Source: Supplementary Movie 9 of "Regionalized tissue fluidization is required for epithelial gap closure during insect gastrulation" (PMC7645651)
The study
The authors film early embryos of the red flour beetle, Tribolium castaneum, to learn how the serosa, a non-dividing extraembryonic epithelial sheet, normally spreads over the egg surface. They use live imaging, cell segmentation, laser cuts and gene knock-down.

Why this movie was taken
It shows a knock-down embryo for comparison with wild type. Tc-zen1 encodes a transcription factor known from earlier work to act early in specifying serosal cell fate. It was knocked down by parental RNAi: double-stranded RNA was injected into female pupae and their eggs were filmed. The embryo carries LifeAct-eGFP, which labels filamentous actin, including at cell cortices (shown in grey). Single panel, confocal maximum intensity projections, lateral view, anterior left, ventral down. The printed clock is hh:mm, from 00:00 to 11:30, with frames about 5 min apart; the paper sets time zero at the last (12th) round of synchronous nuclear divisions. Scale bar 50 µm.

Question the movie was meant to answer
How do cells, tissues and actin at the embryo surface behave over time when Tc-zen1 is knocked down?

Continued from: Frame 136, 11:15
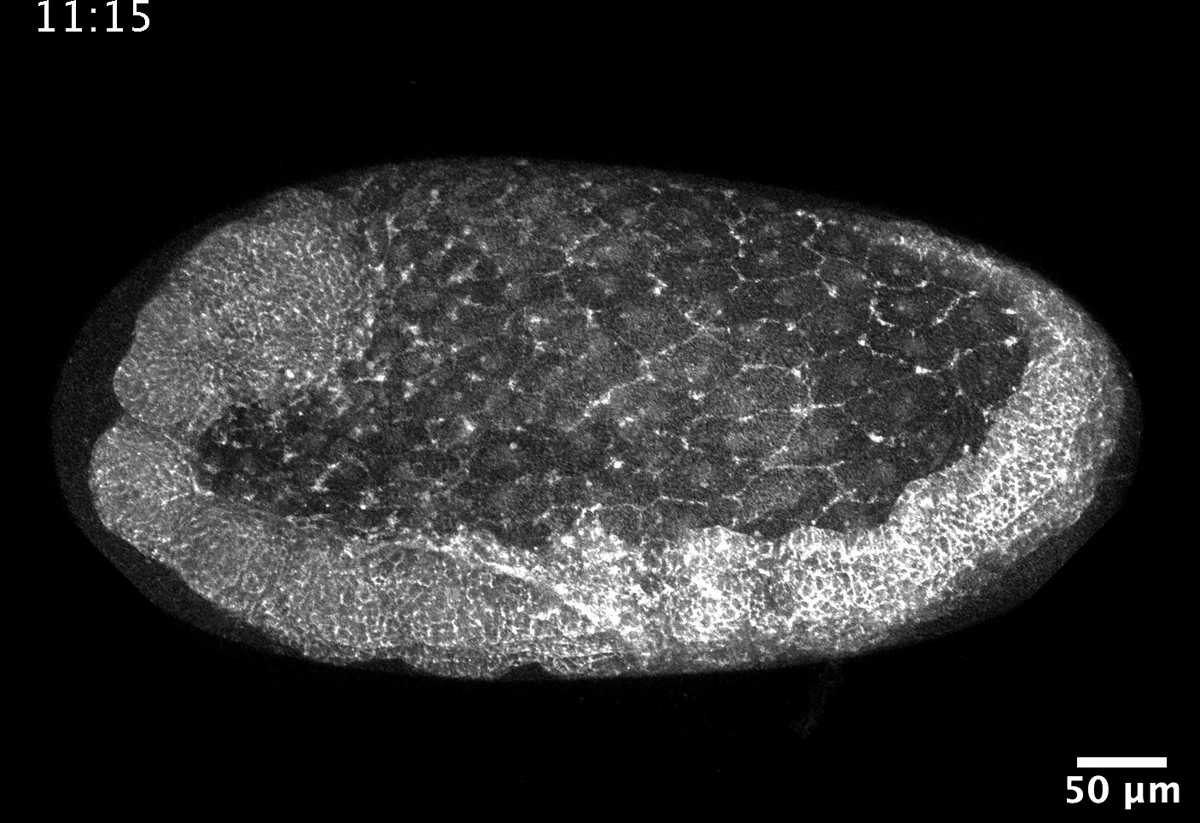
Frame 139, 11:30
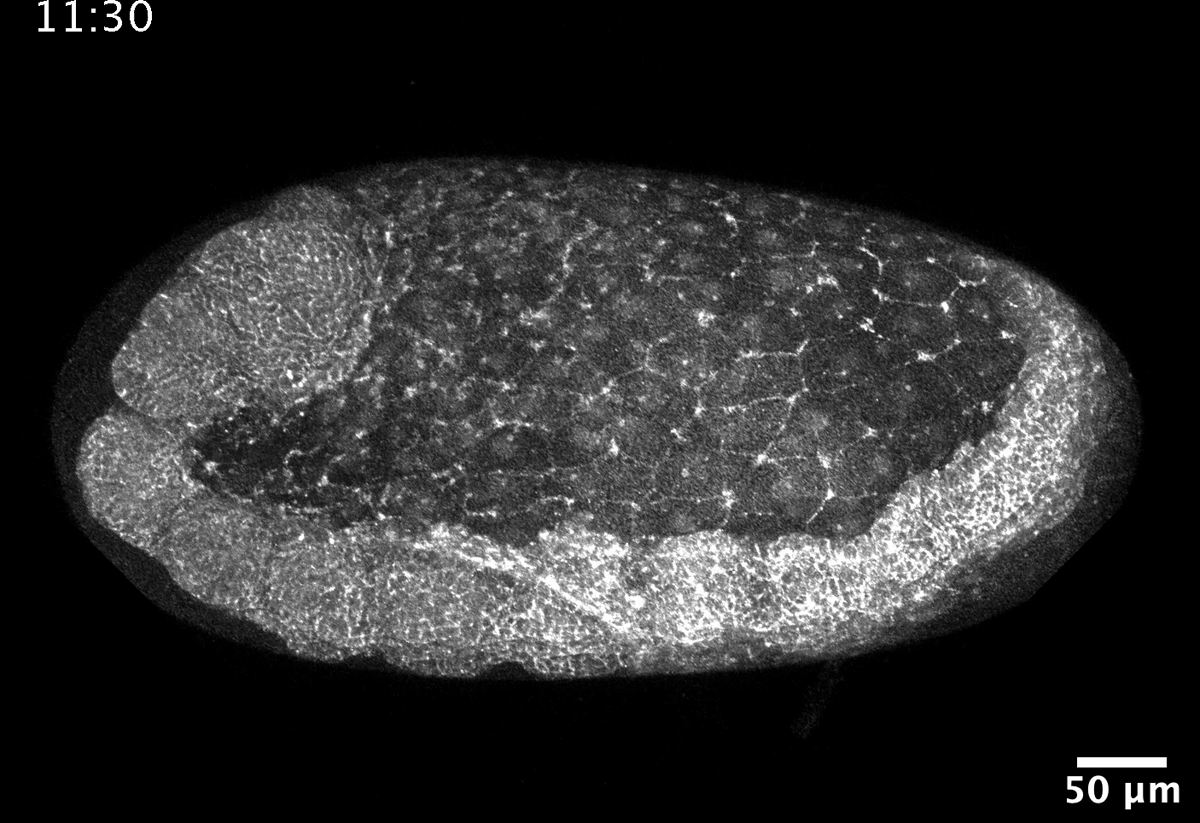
The germband now shows a repeating series of bulges, suggesting that segmental morphogenesis proceeds despite Tc-zen1 knock-down. Shallow transverse grooves sharpen in the anterior-ventral tissue, clearest by 11:25, and most of the indentations behind the first lobe are about 60–80 µm apart. The scallops farther posterior have similar spacing, so segmental bulging now looks likelier than uneven amniotic pull, although buckling during bending could contribute. The foremost ventral lobe pushes another 5–10 µm anteriorly, while the dorsal head lobe gains a rounder rear part with cells aligned around its rim.

The posterior inner border holds nearly still, but its ventral step smooths and the outer bend draws away from the eggshell by roughly 10 µm. The dorsal tip loses tens of micrometres of visible length by 11:20, then stays put, probably rolling out of view; retraction remains possible.

Broad flank cells remain continuous, with shifting LifeAct foci. The oblique rim of the amniotic fold still crosses the ventral flank near mid-egg, covered tissue behind it and exposed tissue in front. At the end the head is uncovered, with no encircling cable: condensation, folding and extension have proceeded, but the covering fold stopped halfway.

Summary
The LifeAct-labelled blastoderm begins as a nearly uniform epithelium at 00:00, and by 01:30 division includes anterior cells that would normally become serosa; only a small cap at the anterior pole does not divide. From about 02:20 the ventral-lateral cells condense into a germ rudiment while dorsal cells widen, probably thinning as the rudiment pulls on them. A posterior pit, first seen around 01:40, deepens into the amniotic fold and narrows to a slit, with cells converging on actin-rich foci at 04:10. The slit closes by about 04:30, but the fold keeps a free rim. This rim sweeps anteriorly over the ventral side by about 150 µm between 05:25 and 08:35, then stalls near mid-egg. Meanwhile the germband extends, probably by convergent extension: by 07:00 its posterior wraps onto the dorsal side and its head moves anteriorly. Broad cells, probably amnion, remain a continuous sheet between its two ends; a round dimming at 07:25 was optical. Later the head rotates dorsally, an anterior cleft forms by 10:30, and segment-like bulges are visible at 11:30. The head stays uncovered throughout.

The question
The movie answers it partly. A broad-celled sheet forms and its posterior fold covers about half of the ventral side, but nothing advances over the head, while condensation, folding and extension proceed (04:10, 07:00, 11:30). Cortical actin changes from continuous outlines (00:00), through strong junctions and transient lines beside the fold (04:10), to isolated vertices and fragments (07:35, 11:30). An actin-rich line follows part of the fold's rim from about 06:40, but no encircling cable appears on the visible side. This fits known strong Tc-zen1 knock-downs, whose extraembryonic tissue is all amnion, with a ventral pouch and uncovered head lobes (PMC11274815). In the study's wild-type embryo the opening closes ventrally (Supplementary Movie 1), and in a second knock-down embryo it stays open to the end of that movie (Supplementary Movie 10). Fate is not marked here, and the opposite side is unseen.

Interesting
First, LifeAct in the flank sheet shifts from continuous junctions (04:10) to bright vertices and short segments (07:35, 11:30). Stretched cells may concentrate actomyosin at vertices, or junctions may thin below detection. I am confident of the pattern, not the cause, because brightness appears to be rescaled in each frame. Myosin imaging and laser cuts at vertices versus junctions would test it.

Second, the amniotic fold advances at about 1 µm per minute (05:25 to 07:45), then almost stops by 08:35 with the anterior half exposed. It may lack a spreading serosa to carry it forward, or a complete cable to draw it shut. The bright line along its rim may be a partial cable; ectopic supracellular cables are reported after Tc-zen1 knock-down (PMC11274815). I am confident of the stall, not its cause. Laser cuts along the rim, with an amnion marker and optical sections, would test it.

Third, the anterior cleft (10:30) may reflect an elongating germband buckling where no cover confines it, or be the foremost of the segmental furrows. The head rotation before it is not special to the knock-down, since the wild-type head also rises dorsally. This is a guess; a segment marker and a later wild-type recording would distinguish these.

